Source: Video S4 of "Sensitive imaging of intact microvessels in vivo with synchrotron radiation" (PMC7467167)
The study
The authors develop move contrast X-ray imaging, which analyses how the intensity of each pixel varies over time in order to separate moving contrast agent from other moving tissues and noise. They test it on live mice.

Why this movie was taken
It is the original, unprocessed image sequence for the ureter experiment. A live mouse received 500 µl of iodine contrast agent (280 mg I per ml) in the tail vein; the iodine is excreted by the kidney, collected by the ureter and delivered to the bladder. It is a single greyscale panel of X-ray projections, with no fluorescent marker. Iodine absorbs X-rays, so places with more agent should look darker; other dense or thick tissue can also look dark. The field covers about 12 mm of ureter and part of the bladder, but not the region near the kidneys. There are no labels, clock or scale bar in the frames. The frame interval, playback speed and exact scale are not stated for this movie. The animal may move, for example by breathing.

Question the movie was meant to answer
How does contrast agent move through the ureter over time, and what else in the field moves or changes?

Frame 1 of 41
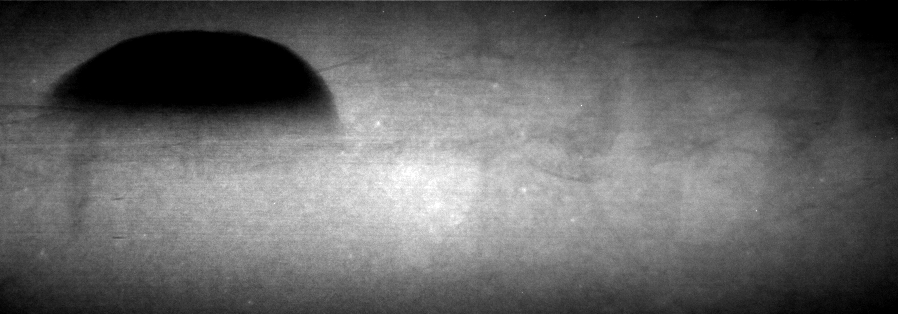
The mouse is already excreting the iodine: the bladder holds enough to absorb nearly all the X-rays across its dark, domed part, so earlier urine must have delivered agent before this frame. Such agents are freely filtered at the glomerulus and not reabsorbed, so they become concentrated as the tubules recover water [PMC3950904]. Urine does not simply drain from the kidney. Pacemaker cells near the pelvis–kidney junction start contractions [PMC9614935], and gap junctions between ureteral muscle cells, rich in connexin43, keep them coordinated [PMC5894946], so each wave can push a bolus toward the bladder.

Both ureters probably carry such a bolus now. A faint dense line enters from the kidney side along each flank of the body, one level with the bladder's dome and one on the opposite flank; neither reaches the bladder.

The bladder's curved wall is sharp on one side, but its dense region fades across a nearly straight band on the other. Heavy, iodine-rich urine has probably layered against the dependent wall. Beside the bladder's far end, a faint dense strip runs across the body away from this layer; it could be earlier urine near the bladder base, or tissue. A short line at the bladder's near shoulder could be a fold, hair or vessel.

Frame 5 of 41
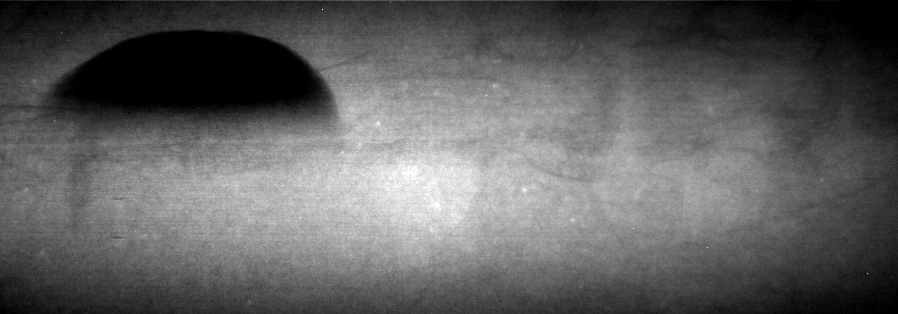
Both ureters are carrying iodine-rich urine toward the bladder. In each, a thin dense segment stretches in from the kidney side and its leading end advances over these frames, about a thirtieth of the field's length per frame. The opposite ureter's front has covered roughly a quarter of its visible course, and the dome-side ureter's front is about halfway to the bladder's near shoulder. Each bolus still extends beyond the field, so a long column of urine is moving. Advance of a filled segment along a fixed path is what peristalsis would produce, although the contracting wall itself is not resolved.

The bladder stores what it has, and its dense layer keeps the same faded boundary. The organ slips slightly away from the ureter field at frame 2 and then returns, both ends moving the same way. That is passive displacement, probably by breathing or viscera, rather than detrusor contraction.

The strip beside the bladder's far end thins slightly at its end away from the dense layer, as would iodine-bearing urine dispersing. The shoulder line stays unchanged.

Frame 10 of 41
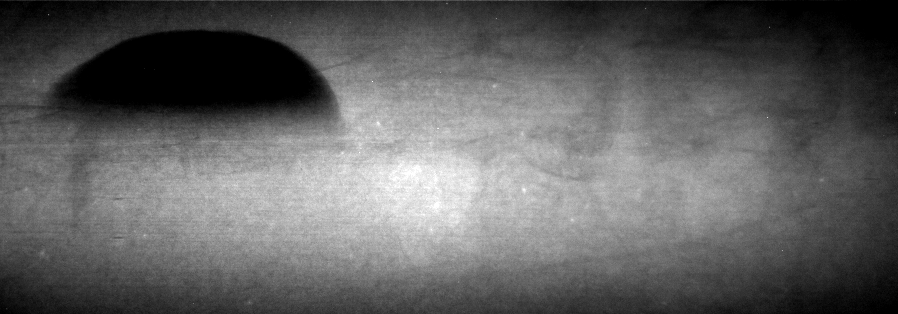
The dome-side ureter has brought its bolus to the bladder's near shoulder: the leading end reaches the wall's outline by the current frame, and the segment continues from there back toward the kidney. In the opposite ureter a second bolus keeps pace and has passed roughly two-fifths of its visible course. Both advance at a similar, steady rate, so the two kidneys have released urine at nearly the same time, though each ureter could still be paced separately.

The boluses are now separating from the kidney side. Their trailing ends come into the field and the ureter behind them loses its dense line, as expected if the wall closes behind the urine.

The bladder continues to store urine. Its edge facing the ureter field creeps slightly outward, while the far end draws in about as little, so the organ is being carried passively and there is no measurable filling. The dense layer keeps its faded boundary. The strip beside its far end goes on weakening away from the dense layer, consistent with earlier urine dispersing.

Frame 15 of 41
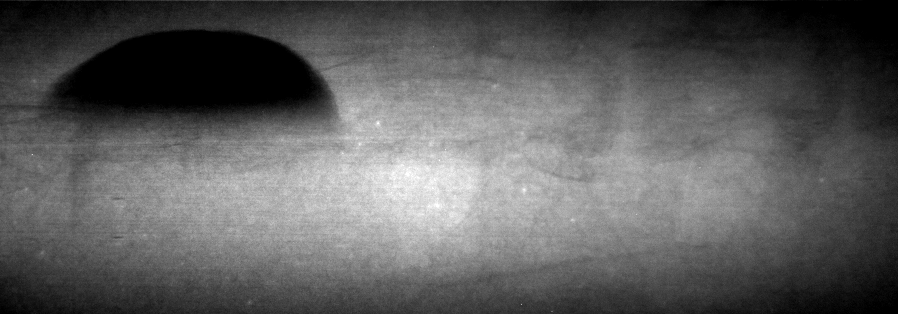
The dome-side ureter is emptying past the bladder's shoulder. Its dense segment now occupies only the stretch nearest the bladder, while its upper course has cleared. The leading part is hidden, probably running in front of or behind the opaque bladder, so passing the shoulder does not mean that urine has entered there. Ureters normally join the bladder near its base.

The opposite ureter's bolus has separated fully from the kidney side and fills a slender segment about a third of the field long, well past the middle of its visible course. The ureter ahead of it and behind it shows no dense line. A closed-off length of urine moving this way is strong evidence for peristaltic transport.

The bladder's edge facing the ureter field moves out until frame 13 and then draws back, while its far end moves out slightly. Both ends shifting the same way means passive displacement, probably by breathing or viscera; the dense layer holds its boundary. The far-end strip has lost much of its density in its middle and outer parts.

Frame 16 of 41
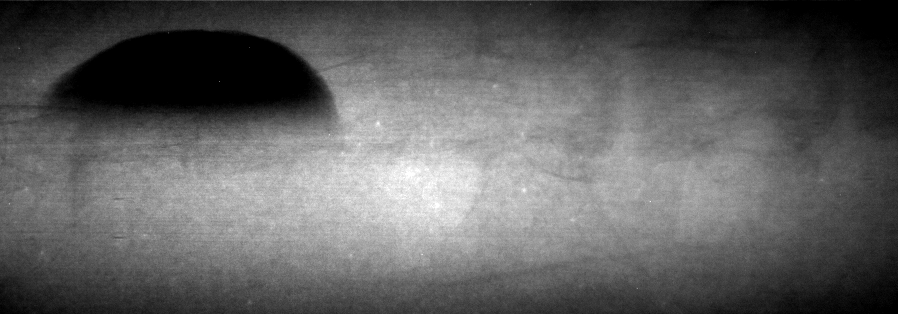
The opposite ureter carries its bolus one step further toward the bladder's end of the field, still as a single slender segment with a clear ureter behind it. In the dome-side ureter, the remaining visible urine shortens toward the bladder's shoulder as the trailing end follows the hidden front. Neither ureter refills from the kidney side, so each is probably resting behind its wave.

The bladder continues to store urine. Its edge facing the ureter field draws back a little further, continuing the retreat noted last time, while fixed detector spots stay put and the dense layer keeps its boundary. A shift this small, with the dome's shape preserved, suggests passive displacement by breathing or neighbouring tissue, not voiding.

The short line at the shoulder keeps its course while the dome-side bolus passes beside its outer part. The line was there before the bolus came, so it is probably a separate fold, hair or vessel. Nearer the kidneys, the broad shadows, probably bowel loops, reshape slightly and nothing else travels along a path.

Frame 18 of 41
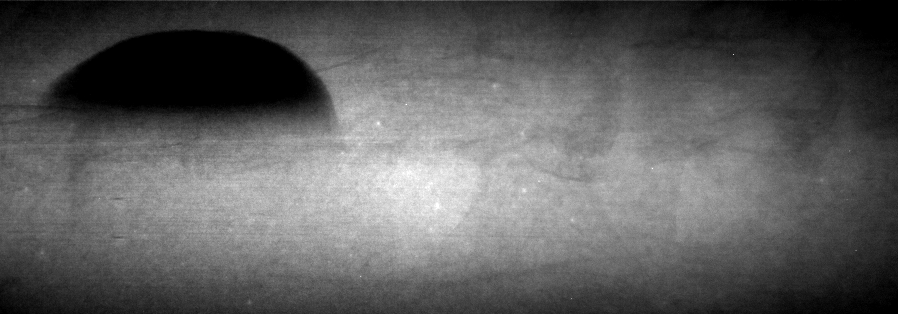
The opposite ureter continues its delivery: the bolus front advances over both steps and is now about three-quarters of the way along its visible course, level with the near part of the bladder. The segment stays about a third of the field long, so urine is moving as one column. The dome-side ureter's last visible urine clings to the bladder's shoulder and is fading as it passes out of view. This adds dense signal beside the shoulder line's outer part and explains why that line looks longer and more distinct.

The bladder is carried further from the ureter field at frame 17 and has just begun to come back. Its near edge and far end move together while the dome's height and the dense layer's boundary hold. A detrusor contraction would be expected to shrink the outline, so breathing or neighbouring viscera remain more likely.

Nearer the kidneys, a pale patch gains a straight-sided border as the bladder reaches this extreme, much as it did near frame 2. Bowel and bladder are probably displaced together.

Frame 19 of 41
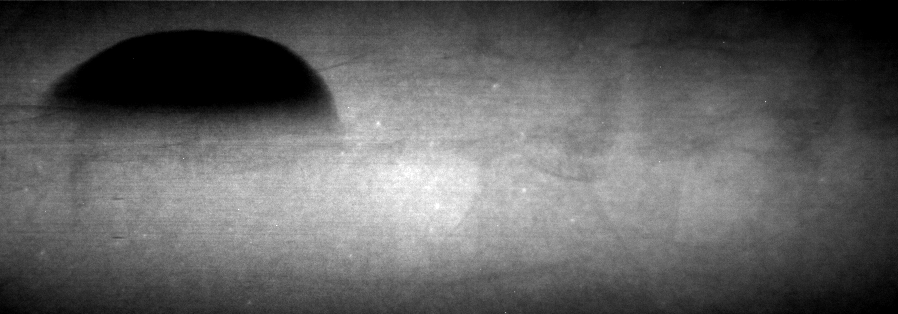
The opposite ureter's bolus moves one step closer to the bladder base as a single slender segment, and the dome-side ureter holds only a trace of urine at the bladder's shoulder. The two waves are therefore out of step near the bladder, probably because the dome-side bolus entered the field further ahead.

The bladder keeps returning toward the ureter field, a return that began in the previous step. Its near edge moves out and its far end draws in, while fixed detector spots stay put and the dome's height holds, so a sudden gain of urine is unlikely. The retreat took only about four frames, as the earlier one around frame 2 did roughly fifteen frames before. That recurrence suggests a repeating push, perhaps from breathing, although two events do not prove a rhythm and the frame interval is unknown.

Nearer the kidneys, the straight-sided border of the pale patch softens in the same step, which supports a shared mechanical displacement of bowel and bladder.

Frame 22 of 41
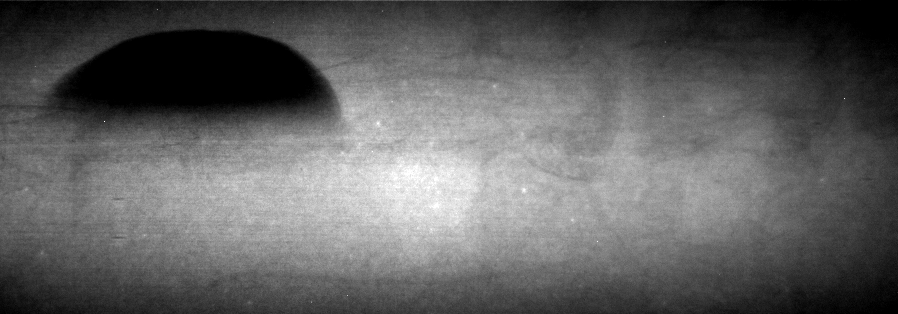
The opposite ureter brings its bolus into a bend near the bladder's end of the field. The leading end turns outward away from the midline and looks denser there, while the stretch behind clears from the kidney side and the segment shortens. The front also advances more slowly than before. Urine is probably collecting in a wider or more distensible distal segment, or meeting resistance near the bladder, although a ureter running partly along the beam would look denser too.

The dome-side ureter has cleared from the kidney side to the bladder's shoulder. Its bolus is now out of view against the opaque bladder.

The bladder continues its return toward the ureter field in small, even steps. The near flank moves out and the far end draws in by about the same amount, so the organ is being carried, not filled. The dense urine keeps its faded boundary. The return has already lasted longer than the retreat that preceded it, as one might expect of a brief push followed by slow recoil.

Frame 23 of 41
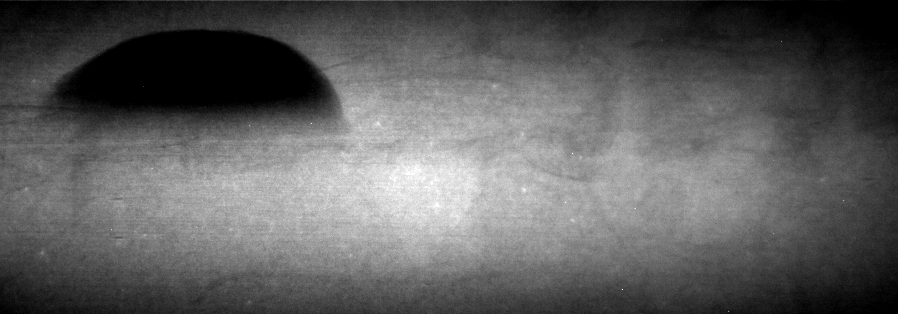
The dome-side ureter's bolus reappears beyond the bladder. A thin dense line now emerges at the far end of the dense urine and slants away from it toward the bladder base, on the far side of the organ from where the bolus went out of view. The ureter therefore probably runs in front of or behind the bladder, and the urine that met the near shoulder did not enter there.

The opposite ureter's bolus pushes further round its bend and grows denser, while the trailing end follows and the segment shortens. Shortening with rising density suggests that the urine is being packed into a distended distal ureter, though the course in depth is unknown.

The bladder's near flank moves out slightly and its far end barely changes, so there is no real deformation. The faint flare low on the near flank is the dim lower edge of the dense layer; no urine is seen approaching it along a ureter, so it is not evidence of an entry point there.

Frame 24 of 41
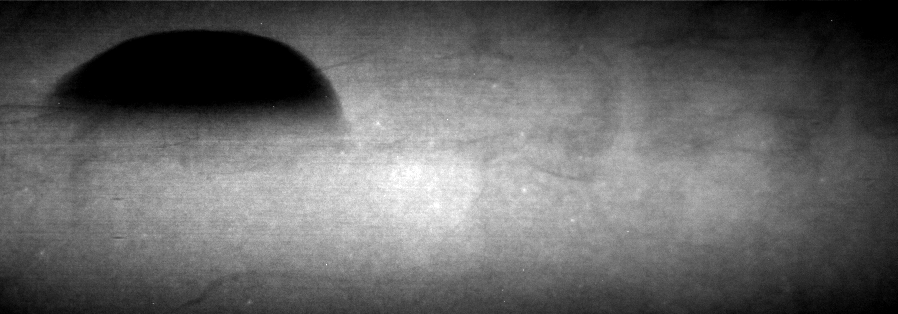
Both ureters are now delivering urine toward the bladder base. The dome-side bolus lengthens beyond the bladder's far end, its front slanting out to a point where the line appears ready to turn. The opposite bolus is plainly visible as a curved, dense segment at its bend, with its front creeping forward and its trailing end still following. The two approach the base from opposite flanks, a near mirror arrangement that fits a pair of ureters and would be hard to explain by bowel, folds or hair.

The bladder hardly moves in this step. Its near flank and far end stay within the usual frame-to-frame variation, and the dense layer keeps its faded boundary. The field is brighter than in the previous frame, so the crisper tissue lines and sharper borders nearer the kidneys reflect exposure, not recoil of the organs.

The strip beside the bladder's far end is at its faintest so far, before either front reaches it. Its earlier contents have probably dispersed or joined the dense layer.

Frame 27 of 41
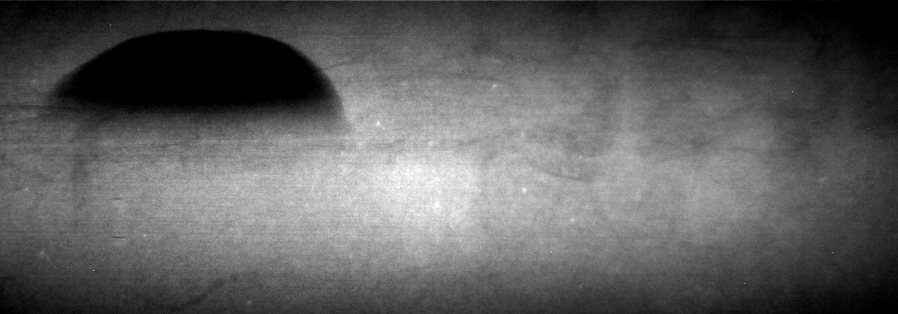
The dome-side ureter has carried its bolus round a hairpin beyond the bladder's far end: the front turns back toward the midline, and by the current frame the near part of the strip begins to darken where this hook leads. This is the first sign that urine from the current wave is reaching the bladder base, probably at or near the ureter's orifice, though the opening itself is not resolved.

The opposite ureter's bolus moves through the lowest part of its bend and is denser still. Its trailing end has drawn closer, so urine is packed into a short, well-filled segment.

The bladder goes on storing urine. Its near flank eases outward very slightly and the far end holds, as the slow return toward the ureter field nears its limit. No voiding or general expansion is seen. The large pale patch nearer the kidneys looks less crisp mainly because this frame is dimmer, so it says little about bowel movement.

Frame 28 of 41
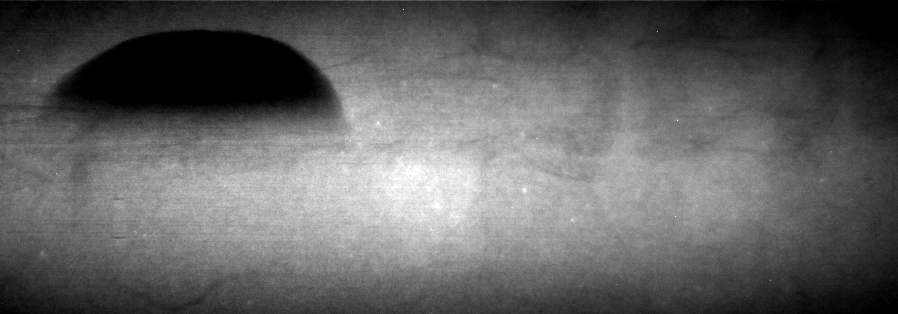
The dome-side ureter keeps feeding the bladder base. Its bolus still runs along the slanting line and hairpin, and the patch of dense urine in the strip beyond the hook grows slightly. The patch lies where the ureter ends, so it probably marks the orifice region rather than a tissue fold.

The opposite ureter's bolus leaves the lowest part of its bend and starts up the other side, its front now directed toward the bladder base while the trailing end follows. Both ureters therefore make a turn before they join the bladder. In humans the last part of the ureter runs through the bladder muscle, which helps to prevent reflux [PMC13400080]; the hooks seen here may lead into a comparable segment in the mouse.

The bladder's near flank has just begun to draw back, by no more than it usually varies between frames. A brighter exposure accounts for the sharper tissue borders nearer the kidneys.

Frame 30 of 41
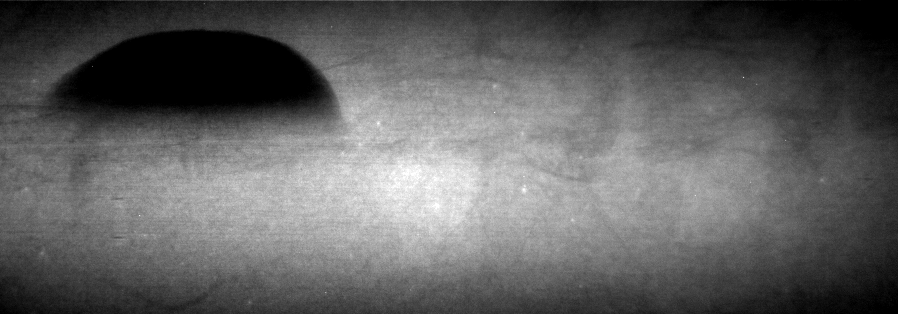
Both ureters approach the end of their delivery from different stages. The dome-side bolus now outlines a complete hook, from the bladder's far end round to the strip, and the dense patch at the hook's end has grown, so its urine is passing into the bladder base. The opposite bolus rises from its bend and its front advances quickly toward the base, filling a V-shaped segment; its trailing end has nearly reached the first turn. No urine is seen returning toward the kidney.

The bladder starts another slow shift away from the ureter field. Its near flank draws in and its far end moves out by a similar amount, while the dome's height and the faded boundary of its dense urine hold. That is transport of the whole organ, not contraction of the detrusor. It begins after a long slow return, as the earlier retreat did after frame 13, so the bladder may be following a repeating abdominal movement.

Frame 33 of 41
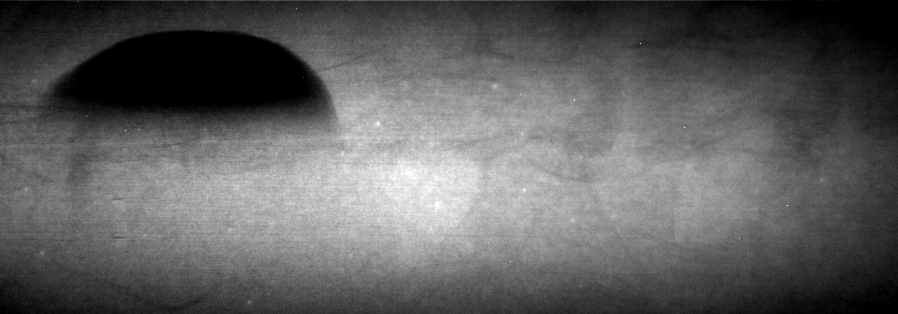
The dome-side ureter has finished emptying: its slanting line and hook fade over these frames, while the patch of dense urine where they end persists near its greatest density. Loss from the ureter as the patch gains is good evidence that the patch is delivered urine, probably entering at the bladder base.

The opposite ureter's bolus has filled its course as far as its own turn near the base and pauses there. Its front barely changes over the last two steps while the trailing end continues to close in, so resistance at the junction, or a turn along the X-ray beam, may be holding it.

The bladder moves further from the ureter field, near flank and far end together, then nearly stops. The same brief retreat occurred around frames 2 and 17, about fifteen frames apart each time, and the straight-sided border of a pale patch nearer the kidneys reappears each time. A repeating abdominal displacement, possibly breathing, therefore moves bladder and bowel together; without the frame interval it cannot be matched to a breathing rate.

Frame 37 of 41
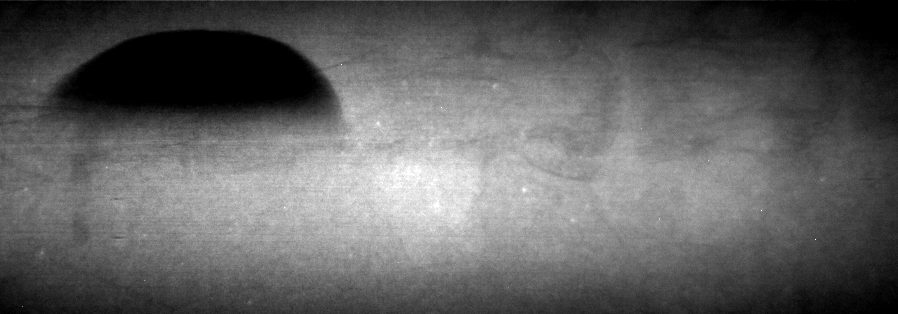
The opposite ureter now empties into the bladder base. A second dense patch appears in the outer part of the strip at frame 34 and grows in each frame, beside the turn where this ureter's course ends, while the ureter's own dense segment shortens and fades. The loss from one and the gain in the other fit urine passing through the junction, and the patch does not spread back toward the kidney. The first patch, from the dome-side ureter, is now slowly weakening.

At the kidney side, a faint dense line re-enters the opposite ureter along the same path as the earlier bolus, and by the current frame one is probably re-entering the dome-side ureter as well. A new pair of waves may be starting as the previous pair finishes.

The bladder returns toward the ureter field, mostly in the first two steps, near flank and far end moving together. The dense layer holds its boundary, so the delivered urine makes no measurable difference to the stored volume. The straight-sided tissue border blurs again with this return.

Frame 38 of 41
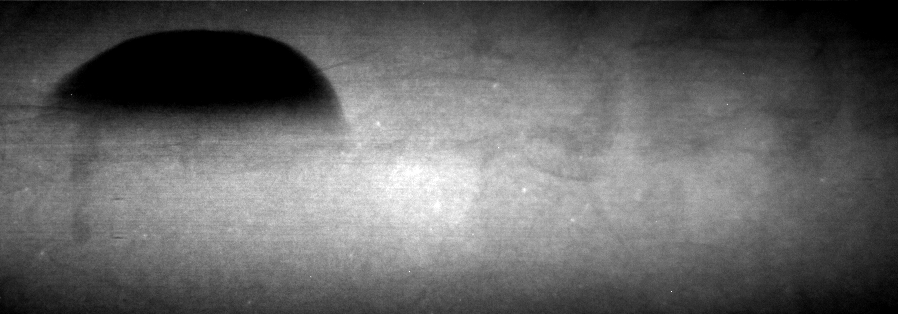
The opposite ureter goes on emptying. Its last dense segment near the bend is thinner and fainter, and the outer patch in the strip stays dense at the end of the ureter's course. Seen now with two patches, one at the end of each ureter, the strip is best read as urine at the bladder base. A fold of skin would not be expected to gain density in step with two ureters. Urine could still be lying in the bladder neck or outlet, but no voiding is shown, since the bladder keeps its size.

The kidney ends of both ureters show a faint dense line again, on the paths used by the first boluses, so a second wave is probably entering each. They are too short as yet to show a speed.

The bladder hardly moves in this step, and the dense layer keeps its faded boundary. This exposure is the brightest of the recent frames, so changes in the apparent depth of the flare, the shoulder line and the bowel shadows should not be read as tissue movement.

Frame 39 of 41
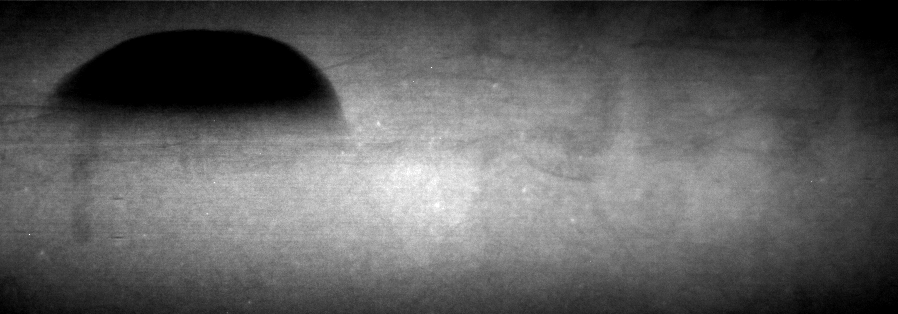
The opposite ureter is almost empty: only a faint trace of its bolus remains near the bladder base, while the outer patch in the strip is slightly denser. The urine has therefore been passed on at the junction, with no sign of reflux up the ureter.

The two patches at the bladder base stay separate, but the inner one, from the dome-side ureter, stretches toward the dense layer and has weakened from its peak. Heavy urine may be sinking from the orifice through more dilute urine to join the layer. That would explain how the layer is fed without visible stirring, but the direction of gravity is not given, so it is a guess.

At the kidney side, the second dense segment in the dome-side ureter is becoming clearer, and the one in the opposite ureter persists.

The bladder holds its position apart from small shifts at each end, and shows neither contraction nor filling. This exposure is the dimmest of the recent frames, which alone makes several tissue shadows look sharper or darker.

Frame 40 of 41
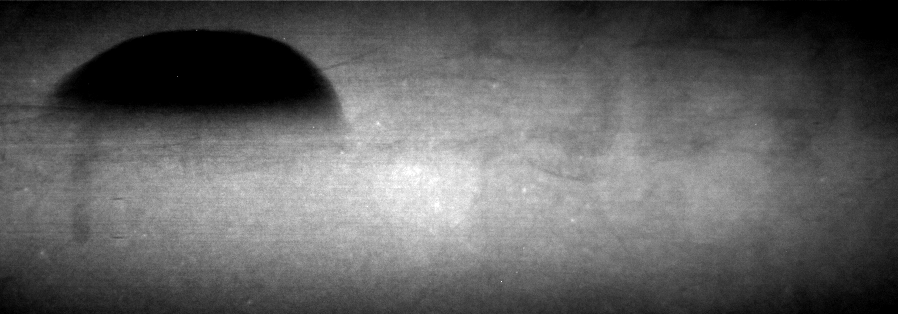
The bladder base holds the urine just delivered: the outer patch in the strip is still becoming denser, although the opposite ureter that fed it now shows hardly any dense line. The remaining trickle may be too dilute to see, or the urine may be gathering at the orifice before it disperses. The inner patch stays near its weakened level. Neither patch moves out along the body beyond the bladder, so there is no sign of urine leaving through the outlet.

The next boluses continue to enter. On both flanks a faint dense segment has lengthened from the kidney side along the same path as before, and the fronts have moved slightly toward the bladder. The ureters are therefore probably starting another cycle while the bladder still receives the last one.

The bladder's near flank and far end shift by less than they usually vary between frames, so nothing new is acting on it. Its dome and the faded boundary of its dense urine hold.

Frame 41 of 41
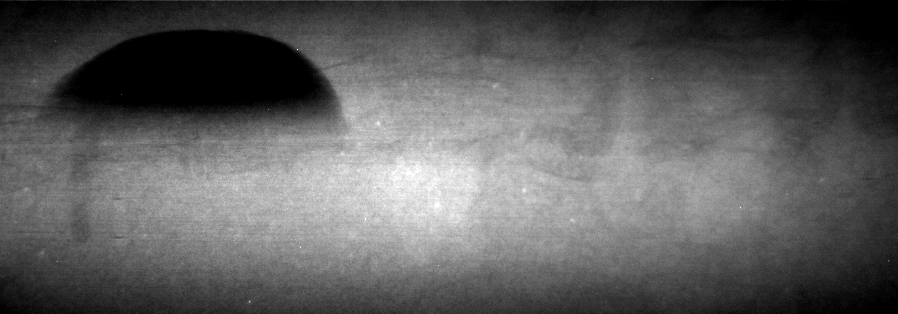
The bladder has almost stopped moving and still stores its urine, and the outer patch at its base reaches its greatest density. Both ureters are again carrying dense urine in from the kidney side, the dome-side segment being the clearer, so a second pair of boluses is under way as the movie ends. The dome and the faded boundary of the dense layer hold.

Across the whole movie, each ureter delivers one complete bolus. Both boluses travel from the kidney side to the bladder base, the dome-side one arriving first, at about frame 27, and the opposite one at about frame 34. Each forms a dense patch where its ureter ends. The bladder and bowel, meanwhile, are displaced together in a cycle of about fifteen frames, probably by breathing or another repeated abdominal movement. Voiding is not seen, and filling is too small to establish. The boluses are faint in these raw projections because they are thin and cross brighter or moving tissue, which is the problem move contrast imaging is meant to address.

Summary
The mouse kidneys filter injected iodine and concentrate it in urine [PMC3950904], and peristaltic waves carry that urine down the ureters. By frame 1 the bladder already held dense urine, probably layered against its dependent wall, and a faint strip near its base, probably from an earlier delivery. Two faint boluses were then entering, one along each flank. The dome-side bolus reached the bladder's near shoulder at about frame 10, went out of view against the opaque bladder, reappeared at the far end at 23, turned a hairpin and formed a patch at the bladder base from about 27. The opposite bolus separated from the kidney side, reached a bend by 22, shortened and became denser there, reached the base by about 31 and built a second patch from 34 to 41 while the ureter emptied. New dense segments entered both ureters by about frames 35–38. Bladder and bowel were displaced together, with retreats around frames 2, 17 and 33. The frame interval is unknown, so nothing can be timed in seconds.

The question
Agent moves as discrete, elongated boluses, about a third of the field long in the opposite ureter (frames 15–21), from kidney side to bladder only; no reflux is seen. Fronts advance about a thirtieth of the field's length per frame at first; the opposite one slows at its bend. If the field is about 12 mm long, that is roughly 0.4 mm per frame. Each ureter starts a second bolus about 40–45 frames after the first, but only one interval is seen. The trailing ends clear, as expected if the wall closes behind the urine, although the wall's contraction is not resolved. The bladder shifts by up to about 3% of its visible length, both ends together, about every fifteen frames. Frame-to-frame changes of brightness explain several apparent changes of tissue sharpness (24, 28, 38–39). Voiding is not seen; filling is not established.

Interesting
1. The two ureters carry boluses almost together, and both begin again near the end. The kidneys may release urine with similar pacing because they share the same load, or the coincidence may be chance. Confidence is high for two boluses, low for coordination. Test with a longer recording and pacemaker imaging on both sides.

2. The opposite bolus shortens and becomes denser at its bend before the patch at its end grows. The distal ureter may distend against resistance at the bladder junction; a course partly along the beam is a real alternative. Confidence is moderate that urine collects there, low for the cause. Test with a second viewing angle and pressure recording.

3. The strip at the bladder base gains density where each ureter ends, then weakens, while the dense layer keeps its straight boundary. Heavy urine may sink from each orifice to the dependent layer with little mixing. Confidence is moderate for delivered urine, low for sinking. Test by turning the animal and by using less iodine.

